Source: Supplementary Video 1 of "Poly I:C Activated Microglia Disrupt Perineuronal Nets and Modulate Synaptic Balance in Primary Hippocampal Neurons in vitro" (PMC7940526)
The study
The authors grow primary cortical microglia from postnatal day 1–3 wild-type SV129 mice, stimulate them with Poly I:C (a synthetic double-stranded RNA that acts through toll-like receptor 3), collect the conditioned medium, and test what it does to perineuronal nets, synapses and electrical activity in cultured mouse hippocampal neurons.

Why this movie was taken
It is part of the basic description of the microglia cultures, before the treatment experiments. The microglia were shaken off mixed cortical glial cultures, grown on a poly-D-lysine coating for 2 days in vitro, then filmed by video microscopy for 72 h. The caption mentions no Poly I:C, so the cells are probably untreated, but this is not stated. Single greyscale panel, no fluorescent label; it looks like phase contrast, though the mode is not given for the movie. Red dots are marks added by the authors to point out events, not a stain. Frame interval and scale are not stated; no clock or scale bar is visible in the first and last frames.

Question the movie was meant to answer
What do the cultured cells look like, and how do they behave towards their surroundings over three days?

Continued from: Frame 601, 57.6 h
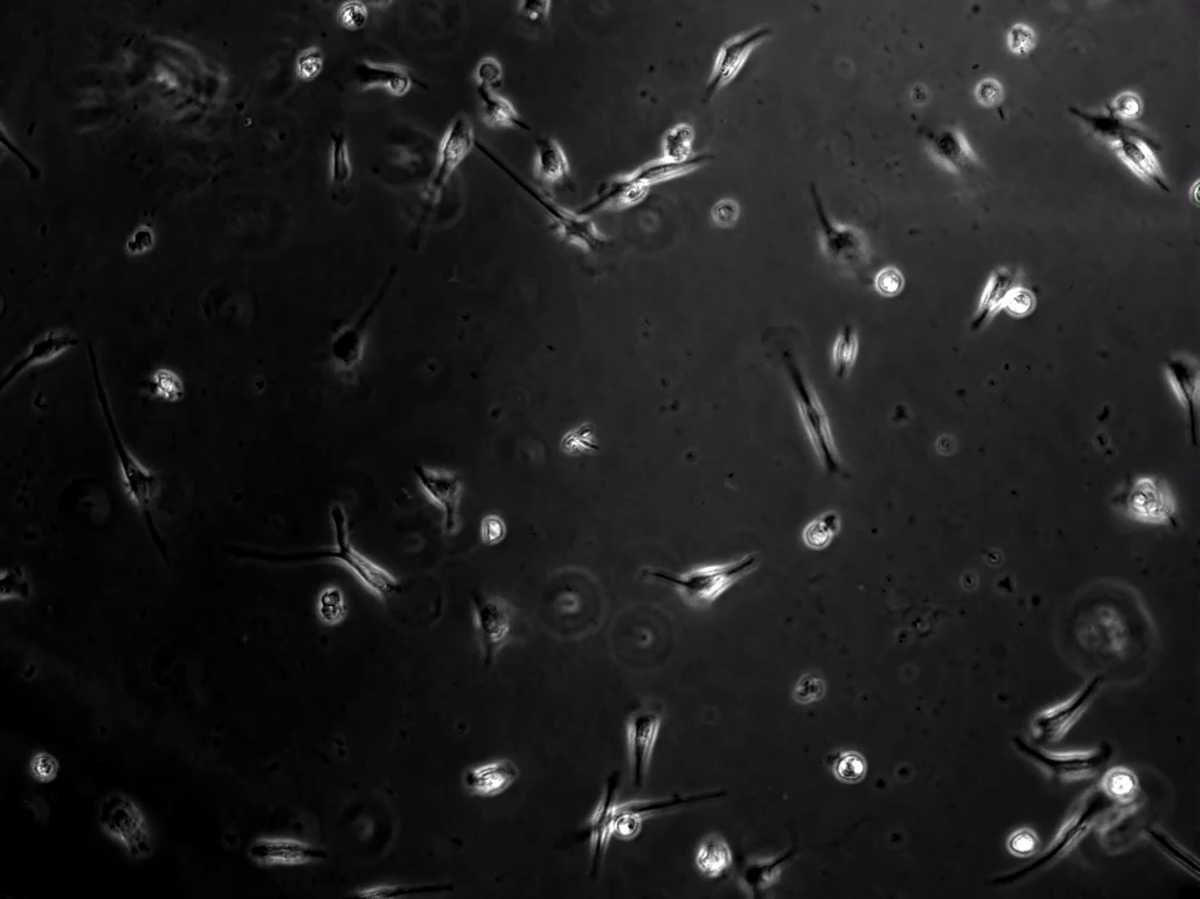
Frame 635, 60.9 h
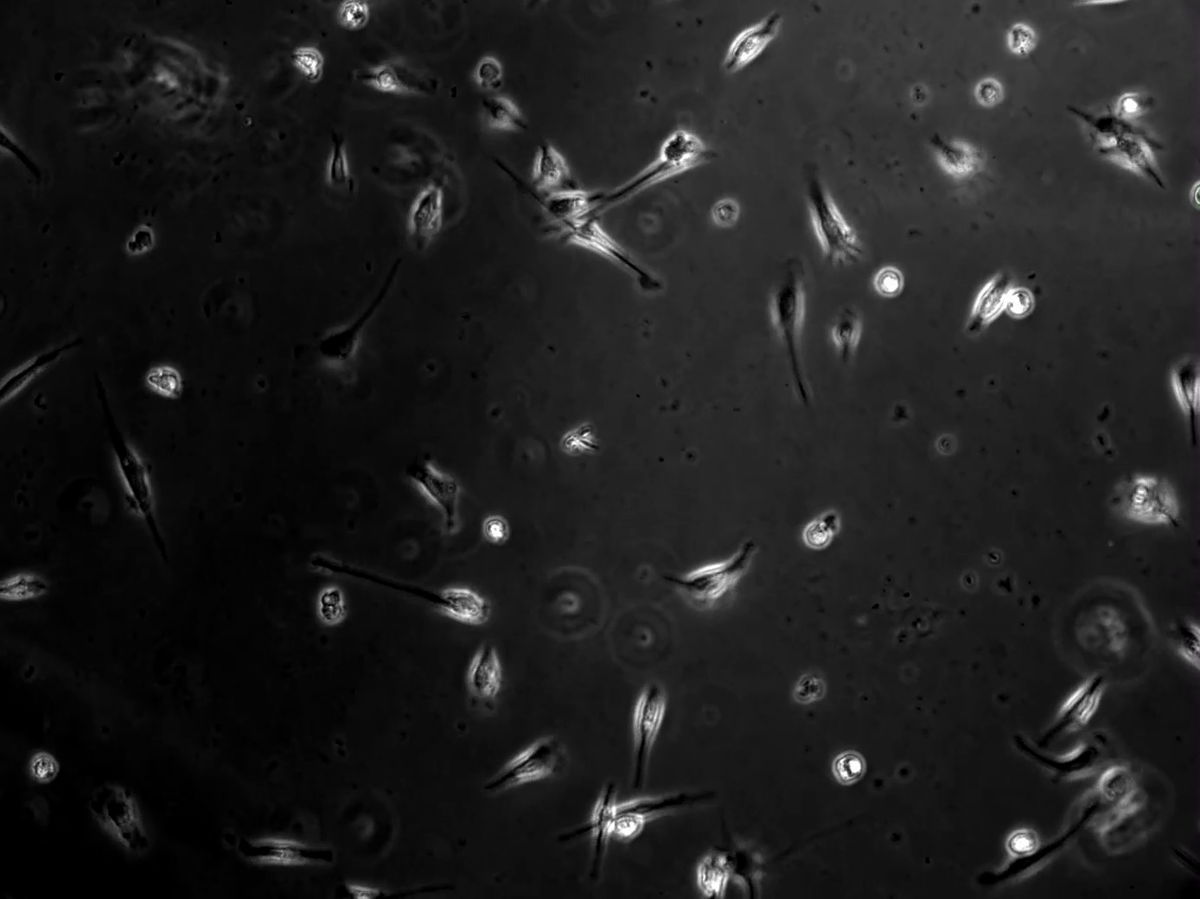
The presumed second phagocyte finishes its reversal, then loses its front after meeting a neighbour. Its former front, now a short side arm, is gone by 58.7 h, a broad front opens by 59.2 h, and the cell crawls on trailing its old tail. From 58.7 h that front touches the process of the spindle that had carried the central round body. The spindle moves away by 60.3 h, and by 60.9 h the phagocyte's front has closed into a compact, bright body. Mutual withdrawal fits contact repulsion, but fronts also collapse here without contact.

The long spindle to the right of the central gap shows protrusion and retraction in sequence. Its body shifts into the fan end, the fan is widest near 59.8–60.3 h, then it collapses as the tail tip pulls in fastest. In the upper cluster, a microglia sends out a thin fan that narrows to a knob by 59.8 h, and its advance stops.

The end of another cluster cell merges between 60.3 and 60.9 h with a granular body it had touched for hours; this could be uptake, but earlier overlaps make it uncertain. Other contacted round bodies remain intact.

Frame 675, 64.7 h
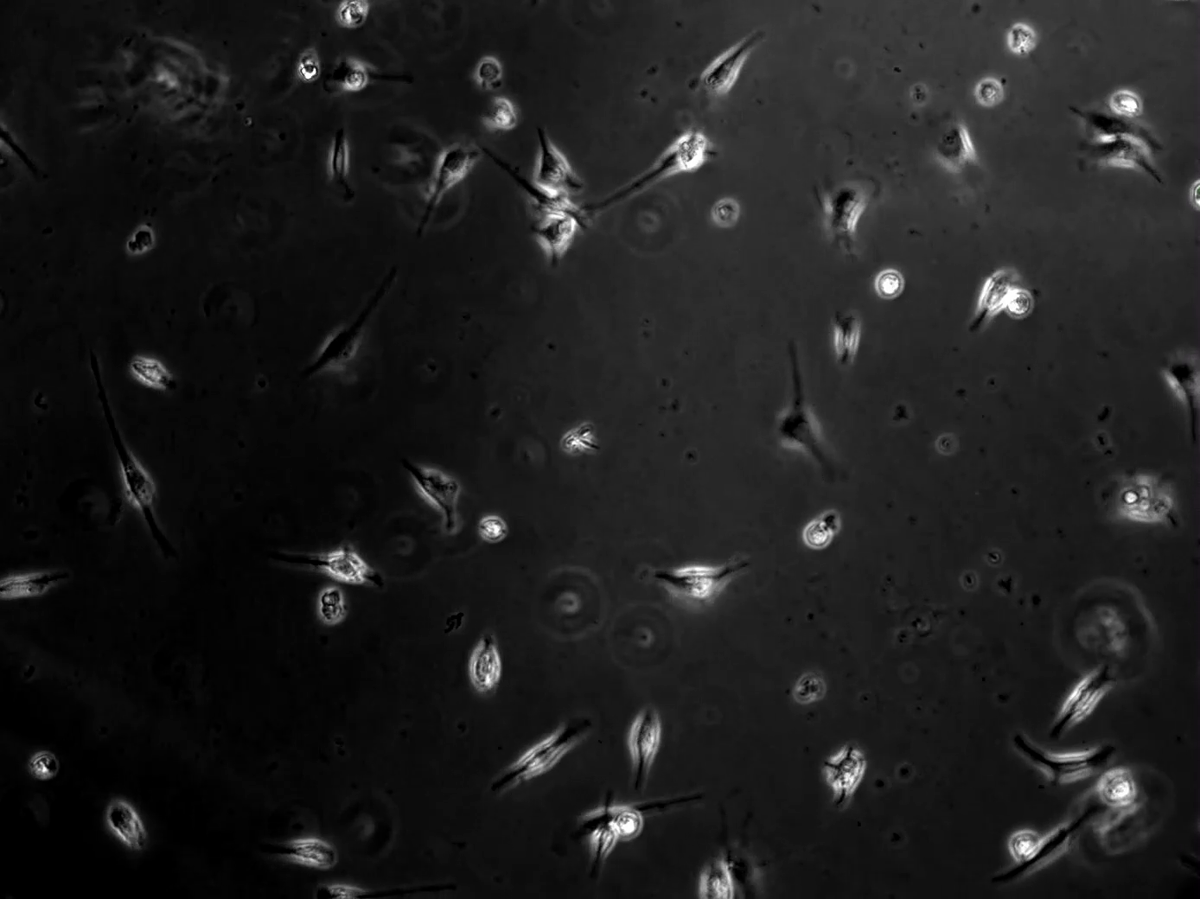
Two microglia reverse by reusing the old tail as a track, so a tail can become the next leading arm. The spindle to the right of the central gap compacts, shifts into its former tail by 62.1 h, then flattens and opens a new front at that end, leaving a thin tail behind. The presumed second phagocyte is also drawn back along its long arm, which then extends farther beyond it. Probably myosin II contraction moves the bodies first, and Rac/Arp2/3 protrusion then restarts at the opposite pole. The second cell now lies once more against its granular round target, which stays intact.

In the upper cluster, the knobbed arm holds until 62.8 h, then disappears by 64.0 h. A short downward protrusion opens at 63.5 h, before the arm is fully gone, so the two fronts briefly coexist.

A bright round cell in the lower right sends out several arms from 63.5 h, so it was alive. The body among the crossed lower spindles remains distinct. The granular body that merged with the end of a cluster cell has not reappeared: that end is now one bright, granular mass, so uptake there is possible but unresolved.

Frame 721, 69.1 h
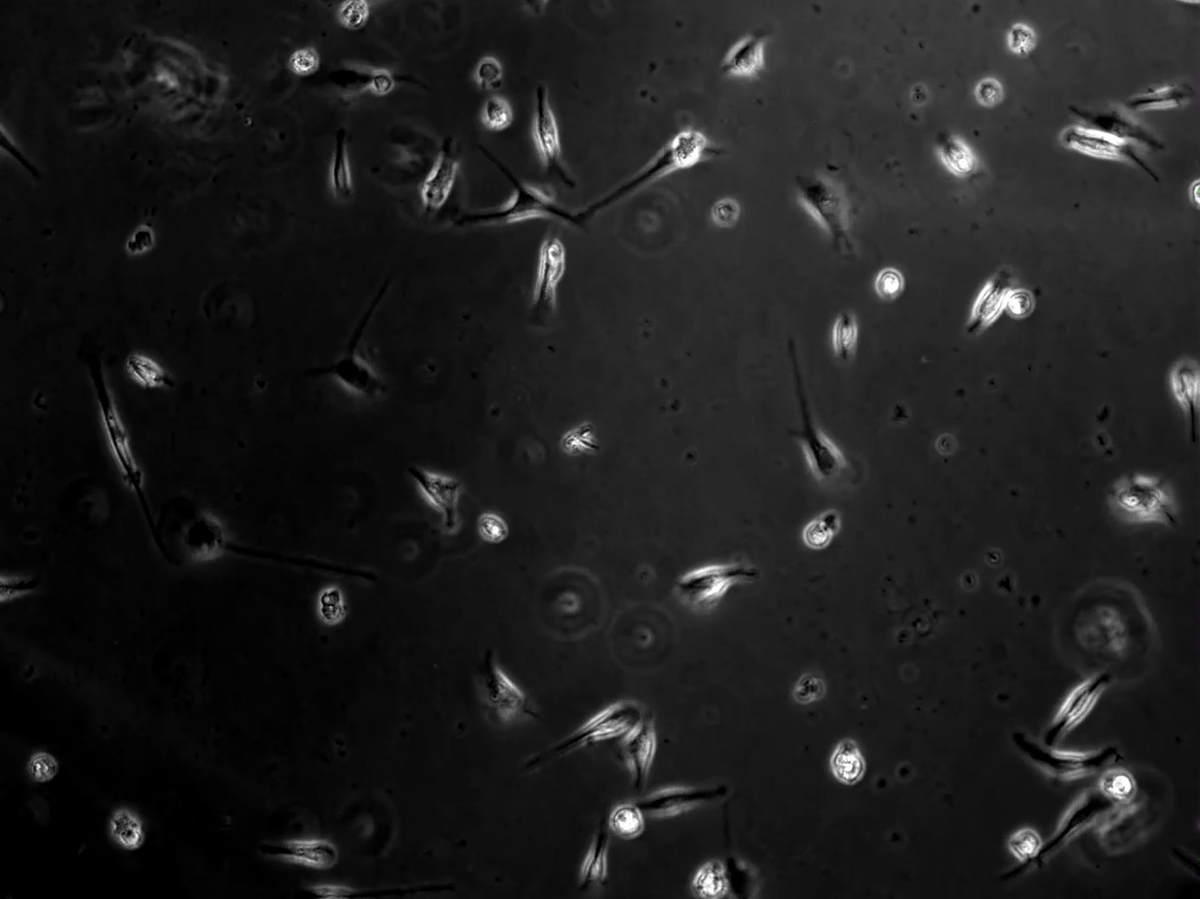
The presumed second phagocyte completes its reversal: the former tail becomes a new front, and the body follows later. Its arm lengthens to 66.1 h and opens into a thin fan by 66.9 h, while the bright body lags. Between 67.7 and 68.4 h the body moves quickly into that end, leaving a long tail behind. Rac/Arp2/3 protrusion probably secured new adhesions before myosin II contraction hauled the body forward. It abandons the granular round cell intact and reaches the left-hand spindle, whose body shifts away into its upper process at about the same time; contact repulsion is possible, but one case cannot show it.

The upper cluster loosens as its lower member moves off as a spindle, exposing a branched cell behind it. The crossed lower spindles separate by 68.4 h, leaving their round body distinct, so their overlap was not uptake. The multi-armed cell in the lower right withdraws its arms and rounds up again, confirming that rounding alone is a poor sign of death.

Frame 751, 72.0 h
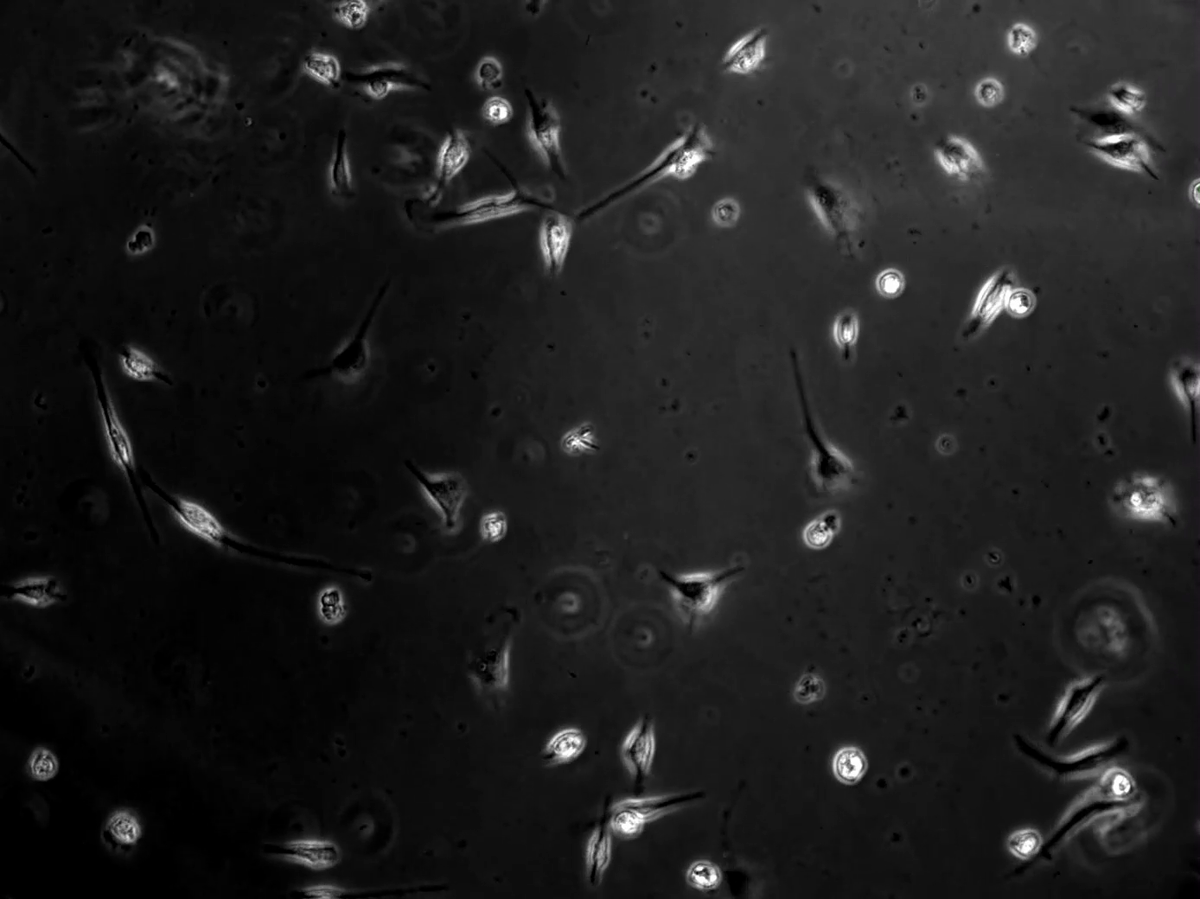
The presumed second phagocyte pushes onto the left-hand spindle, then loses its front and falls back along its own tail. It advances to about 71.0 h, when its angular front and body lie against the spindle; the front is gone by 71.2 h. At 72.0 h it is a bright spindle with only a thin arm still touching. The far tail tip holds throughout, so myosin II tension probably pulled the body home once Rac-driven protrusion failed. Its front also collapsed after meetings with a different spindle near 45 and 60 h. Contact inhibition of locomotion, known in fly blood macrophages (PMC4398973), is therefore plausible, but near 45 h the front first moved past its neighbour, so it is unproven.

In the upper cluster, the branched cell moves its body into its left arm, whose tip broadens, while the departed spindle draws back against its junction. Near the lower edge, a spindle rounds up and parts from its neighbour.

Most contacted round bodies remain distinct, but the granular body that merged with a cluster cell at 60.9 h has not re-emerged. Over three days, probable uptake is seen twice, with this third case unresolved, and no clear division occurs among the cells followed.

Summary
These purified microglia live as motile, largely solitary phagocytes whose shape follows their migration cycle. A cell probably advances by Rac/Arp2/3-driven protrusion, while myosin II contraction and release of adhesions bring up the rear. An imbalance between the two gives thin tails that later pull in (from 19.3 h) or front collapse with the body springing back (35.0–36.7 h, 71.0–72.0 h). Cells also reverse by reusing the tail as the next leading arm (60.9–64.7 h, 64.7–69.1 h).

Rounding is often reversible, so spindle, branched and compact forms are partly states of one cell type.

One microglia appears to engulf a granular body at 5.2–6.1 h, rounds up, and spreads again from 16.5 h. A second probably does so at about 25 h, compacts by 28.8 h and crawls again by 31.7 h. A third body merges with a cell at 60.3–60.9 h and is not seen apart again, but this is unresolved. Most other contacts end with the target intact, including overlaps that mimicked uptake (9.6–12.9 h, 40.3–53.2 h). I saw no clear division, and cell density changed little.

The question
The movie answers this partly. It clearly shows what the cells look like: a mixture of spindle, branched, flattened and round microglia that interconvert (0.0, 31.7, 72.0 h). It also shows clearly that many explore actively, extending processes, crawling, reversing and touching neighbours, while others stay put.

Phagocytosis is well supported but not proven. Both marked bodies vanish on a microglia's arrival and no round body reappears (0.0 against 15.4 h; 15.4 against 31.7 h). After the second, however, a small dark tuft stays on the neighbouring spindle's process, perhaps torn membrane, a side branch or an uneaten scrap. Without a label, internalisation is not visible. Attraction toward targets, the identity of the bodies and the effect of Poly I:C cannot be judged, and one field without a scale gives no rates.

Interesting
1. Uptake is selective. The second phagocyte returns to the same granular round cell near 22, 32, 41, 49 and 62 h and never takes it, so it was spared before the presumed meal as well as after; a full phagocyte alone cannot explain this. Another spared round body later spread, so it was a living cell. I am fairly sure of the sparing; lack of exposed phosphatidylserine is a guess. Annexin V, a viability dye and pH-sensitive labelled corpses, with MerTK or TREM2 blockade, would test this.

2. The two presumed phagocytes behave differently afterward. The first spreads but remains near its meal to 72.0 h; the second travels and repolarises repeatedly. Cargo load, adhesion or cell state could explain this, but two cells are only a hint. Tracking many labelled phagocytes before and after uptake would test it.

3. The second phagocyte's front collapses after meeting one spindle microglia near 45 and 60 h, and another at 71–72 h. This suggests contact inhibition of locomotion, known in fly blood macrophages (PMC4398973), with low confidence: near 45 h the front moved past its neighbour for about an hour first, and fronts also collapse without contact. Comparing collapse rates with and without contact, using an actin reporter and Rho-kinase inhibition, would separate contact signalling from spontaneous failure.

